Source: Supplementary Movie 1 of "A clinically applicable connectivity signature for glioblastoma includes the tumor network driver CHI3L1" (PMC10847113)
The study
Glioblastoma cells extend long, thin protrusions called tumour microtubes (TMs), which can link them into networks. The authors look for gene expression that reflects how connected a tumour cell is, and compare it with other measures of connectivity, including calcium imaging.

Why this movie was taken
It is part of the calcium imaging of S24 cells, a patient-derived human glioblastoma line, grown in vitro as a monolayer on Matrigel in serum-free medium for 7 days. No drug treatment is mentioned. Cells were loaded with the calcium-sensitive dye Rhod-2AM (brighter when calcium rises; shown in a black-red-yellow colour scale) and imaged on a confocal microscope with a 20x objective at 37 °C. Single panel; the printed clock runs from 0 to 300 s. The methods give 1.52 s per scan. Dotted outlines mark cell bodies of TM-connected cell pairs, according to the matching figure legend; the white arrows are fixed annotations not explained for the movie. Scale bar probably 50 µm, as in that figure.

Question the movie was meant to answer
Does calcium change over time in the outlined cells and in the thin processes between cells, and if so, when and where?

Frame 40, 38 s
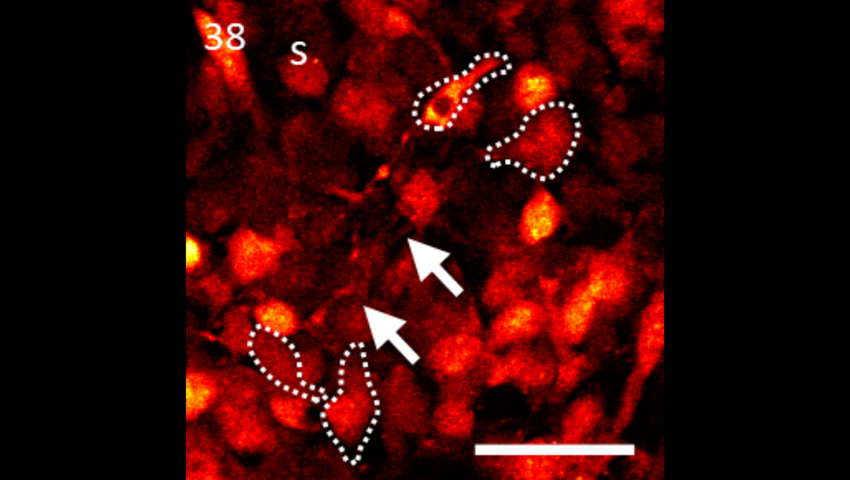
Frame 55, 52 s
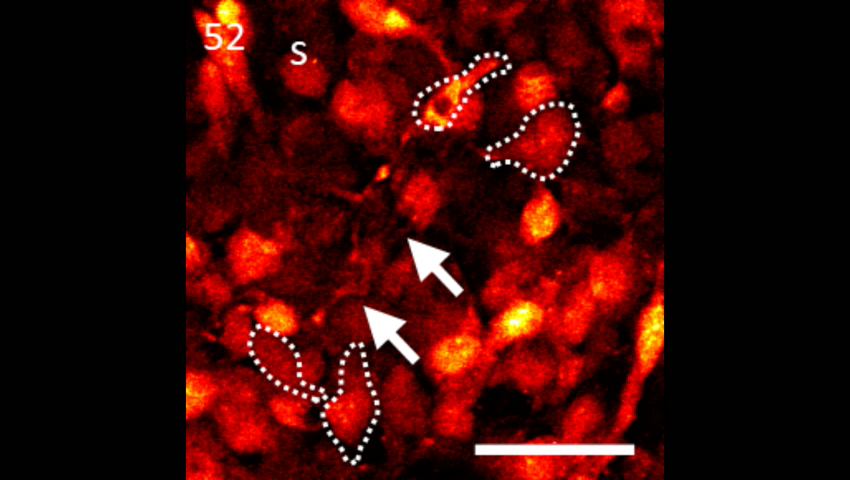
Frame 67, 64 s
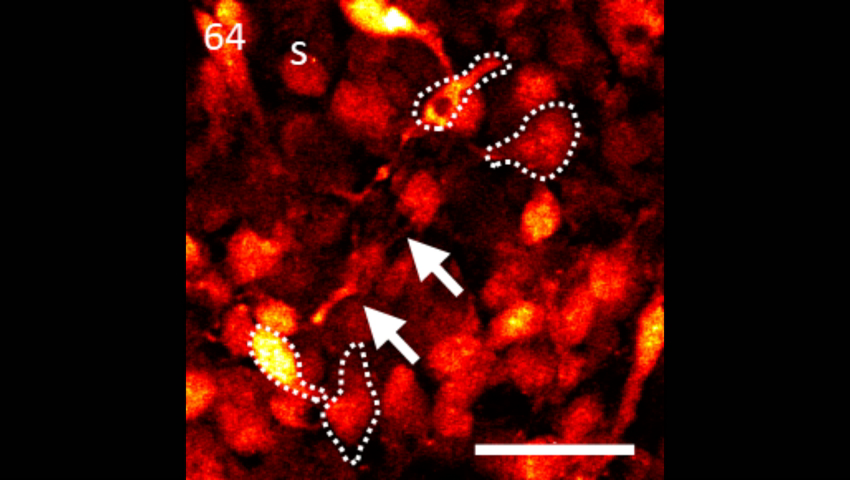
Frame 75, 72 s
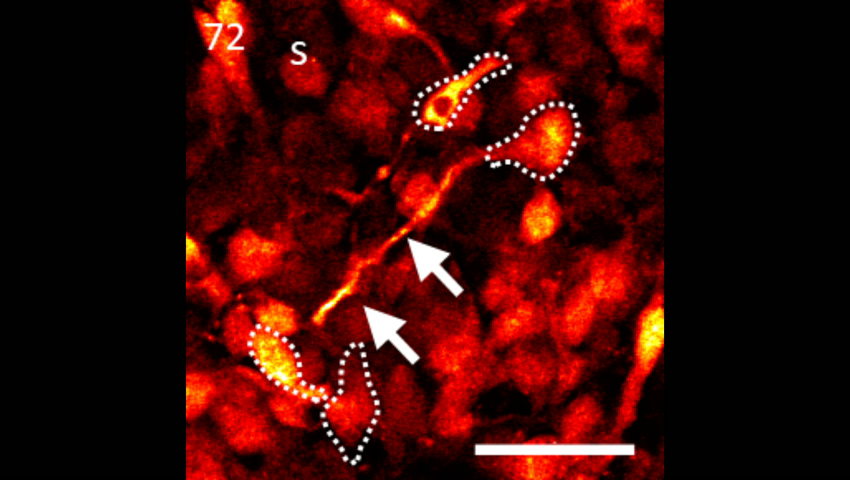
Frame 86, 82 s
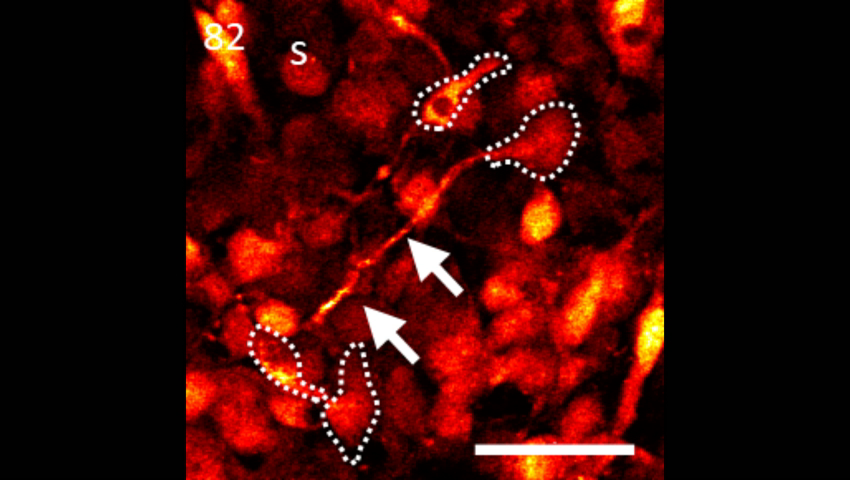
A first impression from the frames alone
The same process recovers fast after one calcium event but stays raised for minutes after a later one. Seen: the lower microtube stretch brightens at 8 s and is nearly back to background by 16 s. After the 64-72 s wave, the same stretch keeps a bright core past 180 s and is still faintly visible near the end. The edge process seems to repeat this: it is bright at 38-42 s and gone by 50 s, then raised from about 94-102 s, with a bright part at the edge through most of the remaining frames. The notes treated persistence as one property of the microtube; the new point is two recovery modes in one place, in two separate processes. Known: mitochondrial calcium uptake rises steeply with cytosolic calcium, and Rhod-2 can report mitochondria. Inference: events above a threshold size may switch a process into a long-lived loaded state, a local memory of a passed wave.

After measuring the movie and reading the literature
Calcium glow outlasts one wave in tumour microtube
In one thin bridge between glioblastoma cells, a small calcium event cleared in about ten seconds while a wave two to five times stronger left a glow that faded over minutes; calcium loaded into mitochondria is a likely but untested cause.

The cause cannot be tested in this recording: there is no mitochondrial marker and no inhibitor, and the clear contrast rests on 2 of 4 sites.

Glioblastoma cells here pass calcium waves along thin microtubes. The first reader saw one stretch recover quickly from an early event but stay bright for minutes after a later wave, and thought a process at the edge did the same.

The microtube contrast is real. At 8 s five segments rise by 76-120 units and return to baseline. The wave at about 64.5 s raises the same five by 224-408; all five are still raised at 86-90 s and four at 180-190 s. The fall has a quick part and a slow part with a time constant near 120 s.

The edge claim fails. The early flash is a rounded body and the later glow is another structure, whose own small and large events leave similar fractions.

A second clear site is the oval cell's tapered end, which keeps 44% of one event and 5% of a smaller, later one, while its nuclear area recovers both times. A vertical microtube is mixed.

Size alone is not the rule. Of 16 strong events across the field, 15 leave under 20%. Of 47 usable events of all sizes, 8 keep 30% or more: five in processes, three of them pieces of the same wave, and three in or beside cell bodies. Pixels with equal peak brightness keep 2-4% after the first microtube event but 46-50% after the wave. What counts is the event and the place.

I infer, at about 60%, that some events load mitochondria, which then empty slowly. Rhod-2 collects there, microtubes are rich in them, and the residue is narrower than the wave front. The main rival, about 25%, is that the 8 s event ran in a neighbouring bundled process: it sits 1-3 px aside and fades early, and the equal-brightness test fits this too. Relative patchiness did not rise after the wave, which weakens the organelle reading.

The paper's Fig. 3a shows the lingering streak at 184 and 188 s without comment; Supplementary Fig. 5 plots peak counts only. The nearest paper opened, PMC3448721, already shows small signals failing to enter mitochondria and long elevations after larger ones. What is left as new is one example along a tumour microtube. A threshold is not shown, and 'memory' is speculation. Separate cytosolic and mitochondrial sensors in one microtube, with and without uniporter inhibition, would decide it.

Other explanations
1. Event 1 and the wave ran in different, bundled processes (about 25%). For: event 1 lies 1-3 px to the left at L28-44, is more even along the tube, and fades beyond about L65; the left flank is no larger in the wave than in event 1; the oval cell is silent at 8 s; and the matched-amplitude contrast is just what two structures would give. Against: same start point, same bend, similar width at the 64 s front. If true, the microtube no longer shows two modes in one place, and one clear site (the oval cell's end) remains.

2. Slow cytosolic clearance or continued entry in thin processes (about 10%). Against: event 1 cleared in about 10 s, the residue is narrower than the front, and it also occurs in a cell's end.

3. Desensitised uptake after a recent load (possible contributor). It could explain the oval cell's weak second residue, as repeat stimulation gives smaller mitochondrial rises elsewhere. It cannot explain the microtube, where the event without residue came first.

4. Focus, local movement or an arriving object (about 5%). Against: global drift is 0.1 px or less and onset coincides with the wave. For: processes shift locally after about 130 s and a bulb at L0-8 dims; this affects the late tail.

5. Display clipping: could flatten the 66-74 s peak only.

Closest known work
NEAREST: PMC3448721 (opened). Cytosolic and mitochondrial calcium recorded together: small cytosolic signals do not enter mitochondria, a threshold is inferred, slow extrusion gives long mitochondrial elevation, and repeat stimulation gives smaller rises. Differs: targeted sensors; no microtubes.

PMC6872662 (opened): in neurons in vivo, mitochondrial transients follow only some, on average larger, cytosolic ones; more than 75% last 60 s or longer. Same two durations in one process; differs in cell type and sensors.

PMC12271852 (opened): Rhod-2AM accumulates in mitochondria.

PMC13215065 (opened): uses Rhod-2AM as a mitochondrial calcium indicator in glioblastoma lines and stem cells. The passages read show no microtube waves or decay.

PMC13082123 (opened): preprint; glioma microtubes are rich in mitochondria and carry calcium waves. No residue in the passages read.

PMC11457690 (opened): Rhod-2 imaging of glioblastoma cells at the same frame time. No residue in the passages read.

LEFT AS NEW: such a residue along a tumour microtube after one passing wave, seen in one recording. Ten searches found no report of it.

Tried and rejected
A field-wide size threshold: no relation and 15 of 16 strong footprints recover. Edge flash and edge rise as one process: rejected. Edge process alone as a repeat: its 46 s event leaves the same fraction as its large event. Vertical microtube as a repeat: mixed, one small event confounded by the neighbouring wave. Separation into wide and narrow components: failed. Patchiness as proof of organelles: ambiguous. Granule transport: patches creep by a few pixels at most. Residue set by local peak brightness: rejected by matched-amplitude pixels. Checks stopped on script errors; only printed parts or reruns are used.

